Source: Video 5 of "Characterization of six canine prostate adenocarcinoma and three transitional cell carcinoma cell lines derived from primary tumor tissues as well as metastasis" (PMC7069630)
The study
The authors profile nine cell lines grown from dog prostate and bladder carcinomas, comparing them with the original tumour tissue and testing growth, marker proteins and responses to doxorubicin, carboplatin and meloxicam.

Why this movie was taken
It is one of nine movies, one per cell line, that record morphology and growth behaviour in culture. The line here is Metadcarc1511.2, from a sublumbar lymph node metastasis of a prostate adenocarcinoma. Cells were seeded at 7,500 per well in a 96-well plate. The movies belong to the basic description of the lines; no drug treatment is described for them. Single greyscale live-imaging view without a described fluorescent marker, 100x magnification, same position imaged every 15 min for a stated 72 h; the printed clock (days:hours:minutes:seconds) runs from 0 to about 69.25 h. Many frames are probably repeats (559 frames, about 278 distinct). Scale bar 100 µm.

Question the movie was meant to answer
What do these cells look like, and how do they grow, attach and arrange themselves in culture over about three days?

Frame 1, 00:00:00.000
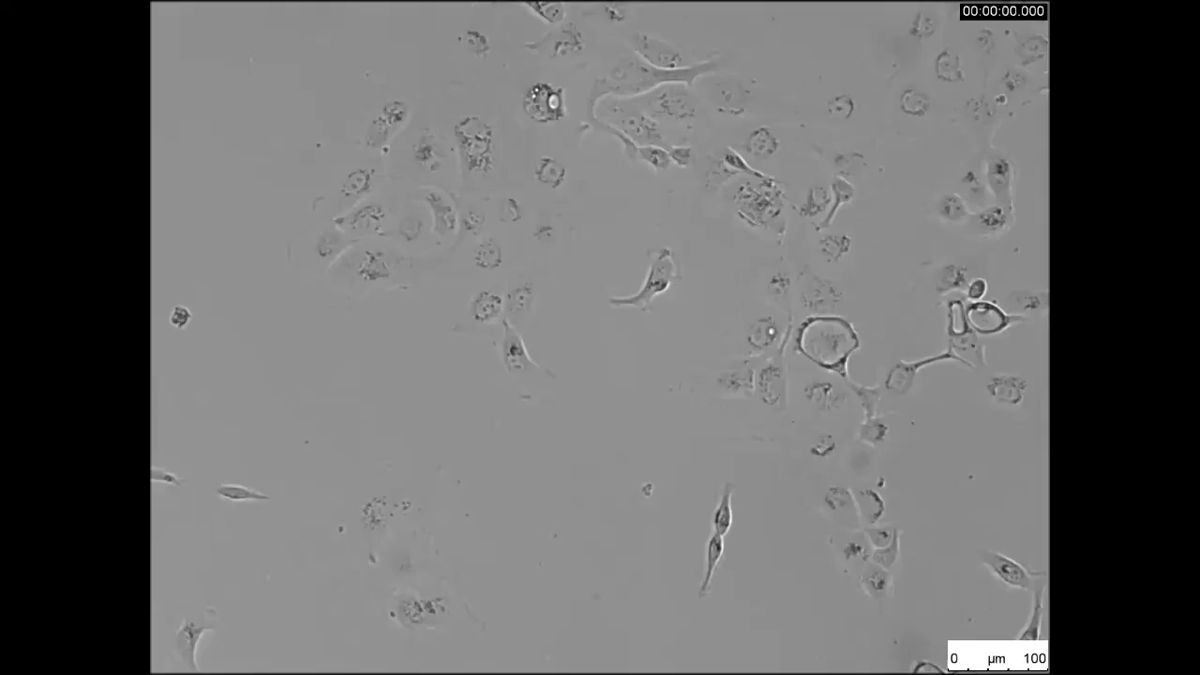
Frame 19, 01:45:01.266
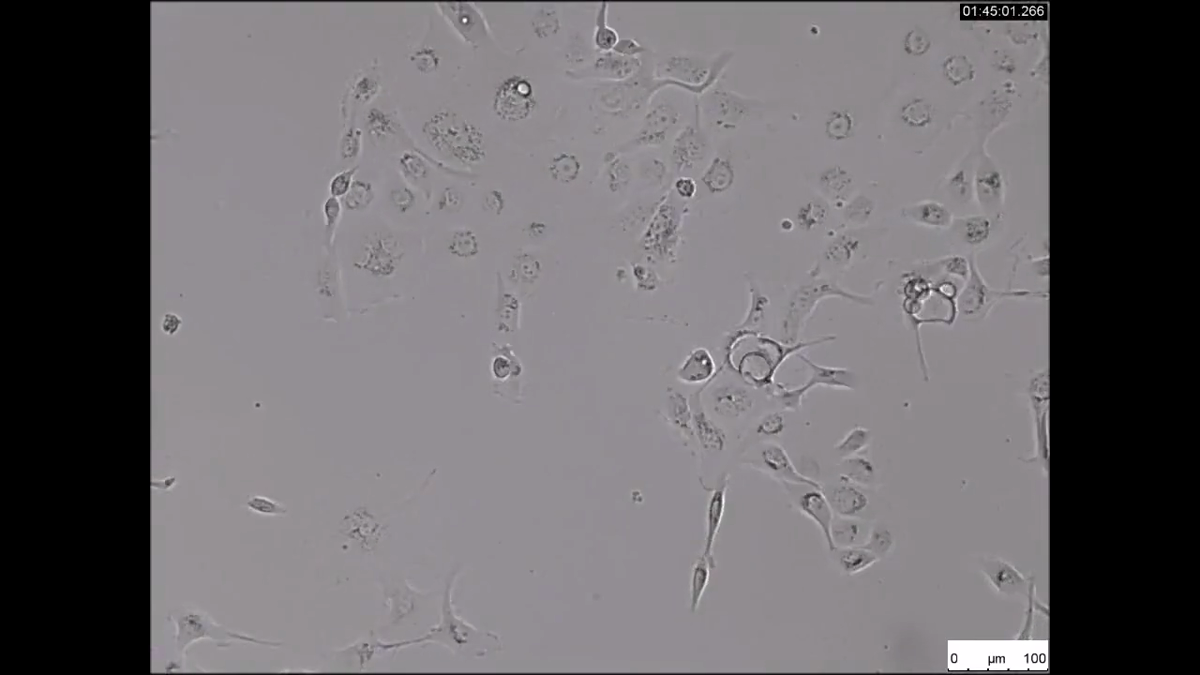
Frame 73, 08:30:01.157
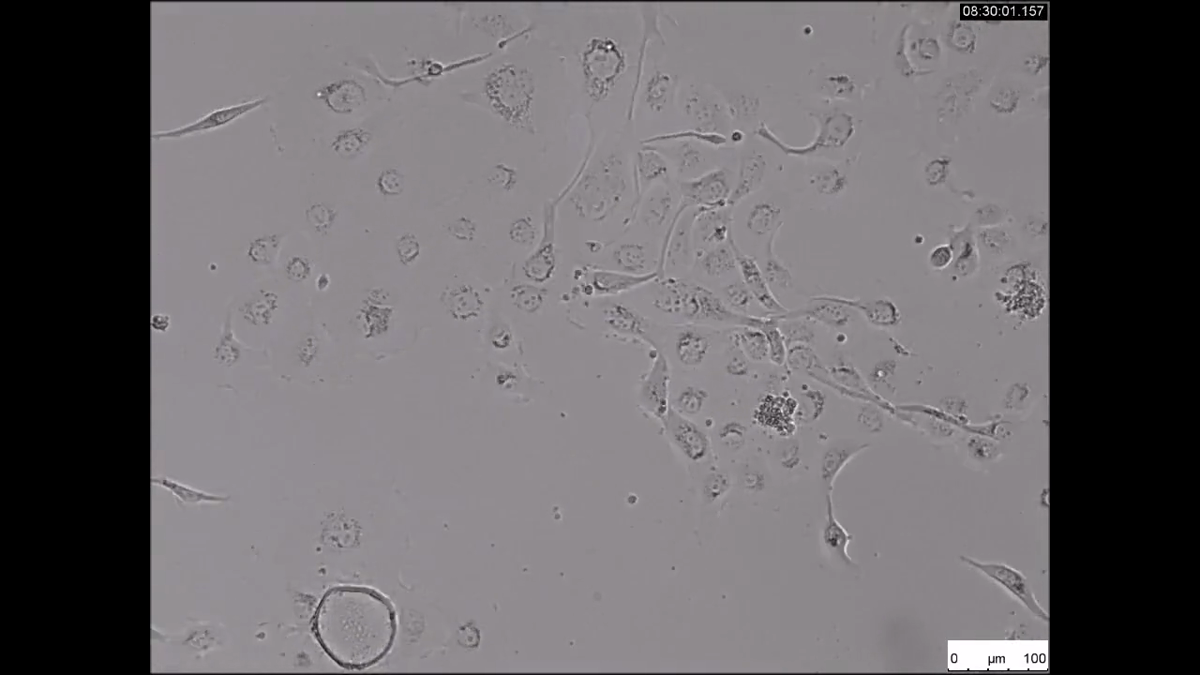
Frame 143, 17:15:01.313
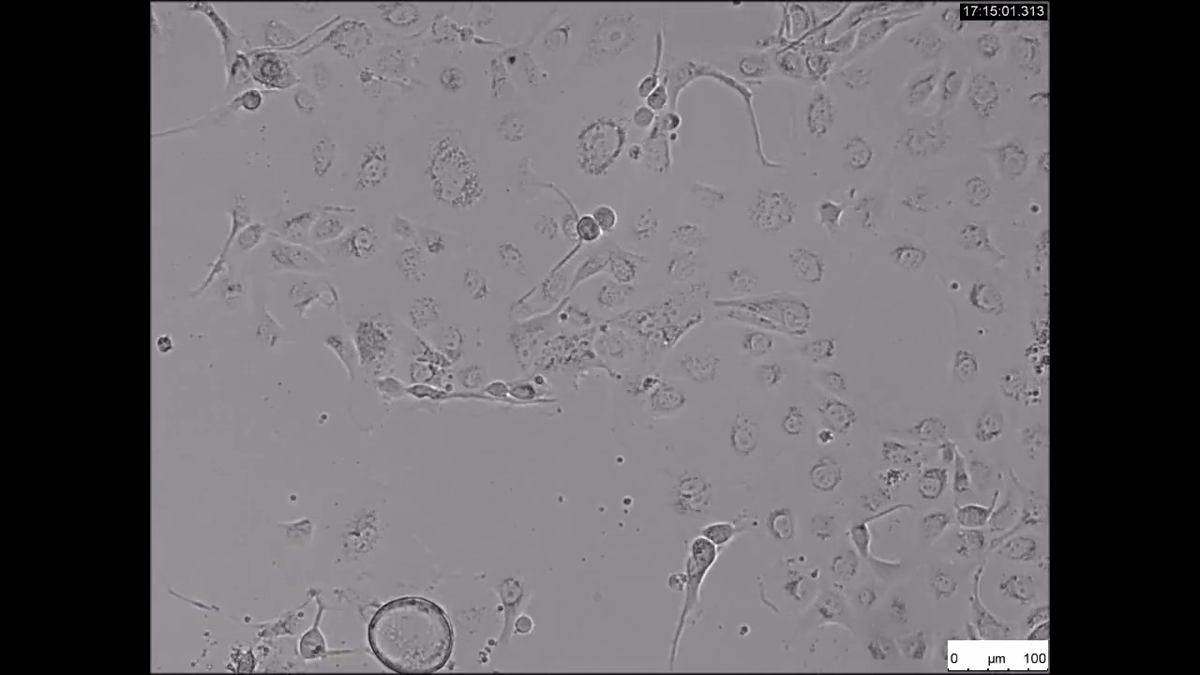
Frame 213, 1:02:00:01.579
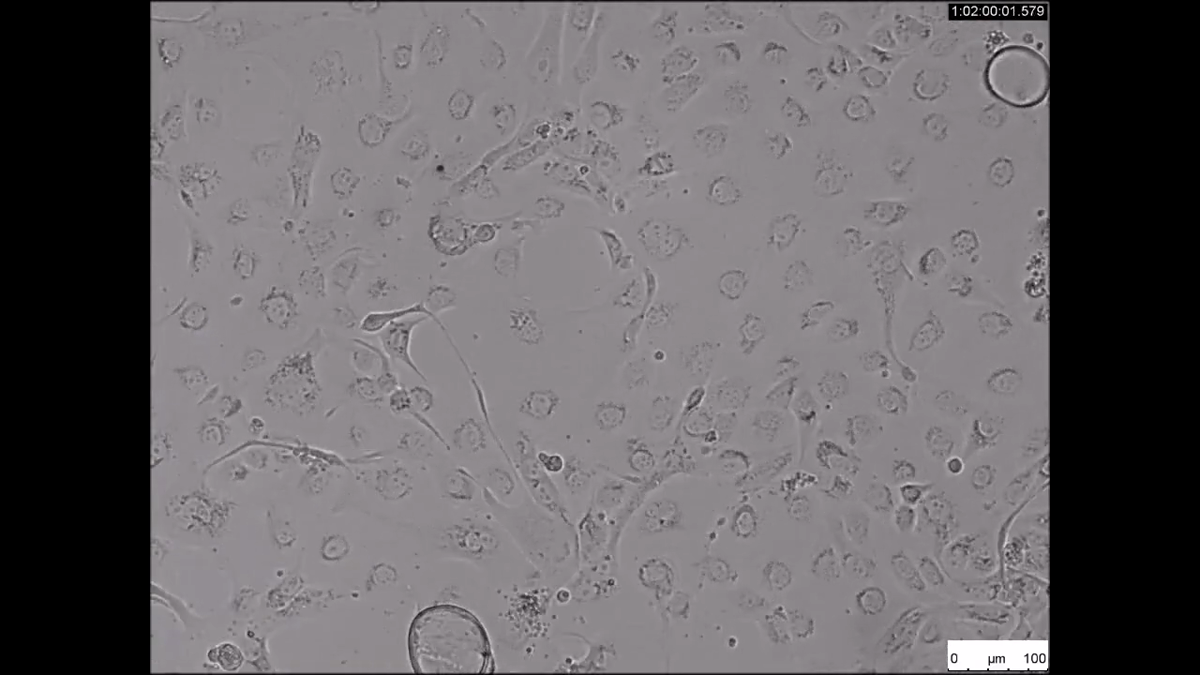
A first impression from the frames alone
Giant clear compartments recur for three days and may be a trait of the line, possibly outsized cytoplasmic vacuoles. The frames show sharply outlined clear compartments about 60-100 µm across at seeding density, in the spread layer and in the late crowd, and a new one enters at the upper edge after about 66 h. Some early ones have only a thin rim and a tapered process, as a single vacuolated cell would. The 40 h ring has a thick wall joined by many elongated cells, as a lumen or fluid dome would. Large cytoplasmic vacuoles are a known cytological feature of some urothelial carcinomas and of signet-ring-like cells. It is inference that this prostate metastasis line keeps such a programme. The background does not mention these structures. There may be two classes, single-cell vacuoles and multicellular lumens.

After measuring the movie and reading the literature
Tumour cells carry giant clear compartments
In this dog prostate cancer line a few cells carry clear compartments roughly 45-90 micrometres wide that can crumple, shrink or give way to cell fragments; the paper already reports that this line is full of vacuoles, though not how big or changeable they are in living cells.

The tests that would settle what these structures are (nuclei, membranes, depth, a tracer) cannot be run on a transmitted-light movie. The argument below is about which reading fits best.

The structures are real. Six were followed and three measured. At about 1 µm per pixel the early ring is 51-58 µm wide, the lower-edge ring 77-82 µm and the ring beside the cord 86-90 µm, somewhat smaller than the first reader's 60-100 µm. Inside the early and lower-edge rings the grey level equals that of the medium; the cord ring is slightly brighter, most so after shrinking, which is a mild point against a uniform watery filling. Outlines fold, and early rims put out crawling processes, so bubbles, oil or debris are unlikely.

They change. The first early ring crumples, rounds up with a clear sac and gives way to dark fragments between frames 31 and 61; the second is matched to fragments by position only. That is 2 of 6. The lower-edge ring lasts more than a day. The cord ring falls from 86 to 54 µm in 30 min and remains a closed disc; this is a single event, and an inner disc may simply have been uncovered. Its neighbours divide, fade or open. The three isolated rings look like single vacuolated cells. The three late ones may equally be small lumens or clusters of vacuolated cells.

Clear rings recur in 2 of 5 other movies: Metadcarc1511.3 from the same dog (46-60 µm) and Adcarc1508 from another dog (44-62 µm). Adcarc1511.1 is equivocal. TCC0840 and Adcarc1258 show none in sampled frames. So the feature is neither unique to this line nor seen in every well; one field per line allows no more.

The source paper already reports the main point: numerous cytoplasmic vacuoles in 1511.2, 1511.3, 1508 and TCC0840, with crescent cells around clear spaces in the 1511.2 pellet. Two facts sit awkwardly: the fixed vacuolated cells are only about 30-35 µm wide, and TCC0840 showed no giant rings here. The first reader's vacuole guess is right in kind; the urothelial programme is not supported, because line and tissue are listed as uroplakin III negative.

What the paper leaves out, in the parts read, is live size and fate. The nearest outside result, giant vacuoles in detached, actin-disrupted cells, concerns a different condition, and the cause here is untested.

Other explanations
1) Multicellular lumen or fluid dome: fits the thick wall of the cord ring, its quick loss of area and the septate neighbour; fits the isolated crawling rings poorly. About 50% for the late rings, about 20% for the isolated ones.
2) Gas bubble, oil drop or debris: against it are folding outlines, cell processes and, in the early and lower-edge rings, interior grey equal to medium; the brighter shrunken cord remnant is a mild point for lensing. Below 5%.
3) Plastic or medium effect common to all wells: absent in sampled frames of 2 of 5 other lines; below 10%, with one field per line.
4) Stress vacuolation after seeding, or vacuoles from engulfed dying neighbours: a possible cause of the same vacuoles, not an alternative to them; 2 of 6 bearers gave way to fragments. About 30%, untested.
5) Bare hole in the cell layer: isolated rings move and fold; below 5%.
6) Retained urothelial or signet-ring programme: not supported. The paper's Table 2 text lists 1511.2 and Ln4.2 as UPIII negative; mucin untested. Below 10%.

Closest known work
PMC7069630 (source, opened): reports the vacuoles in the same lines from stained pellets; left over are live size and dynamics. PMC11542918 (opened, passages; nearest outside paper): giant unilocular vacuole in suspended mammary and other secretory-tissue cells with disrupted actin, formed by a macropinocytosis-like process and protective against death; here cells are attached and untreated, and 2 of 6 bearers gave way to fragments. Abstract only: PMC12238380 (lumen nucleation and fusion in organoids), PMC5342458 (review of vacuolization), PMC4082678 and PMC8430554 (other canine urothelial lines).

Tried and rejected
First rim tracing was mis-centred and discarded. Whole-image phase correlation is dominated by cell motion and was not used as drift correction. The f539 contour was discarded. Prevalence per line was not computed, as there is one field per line.

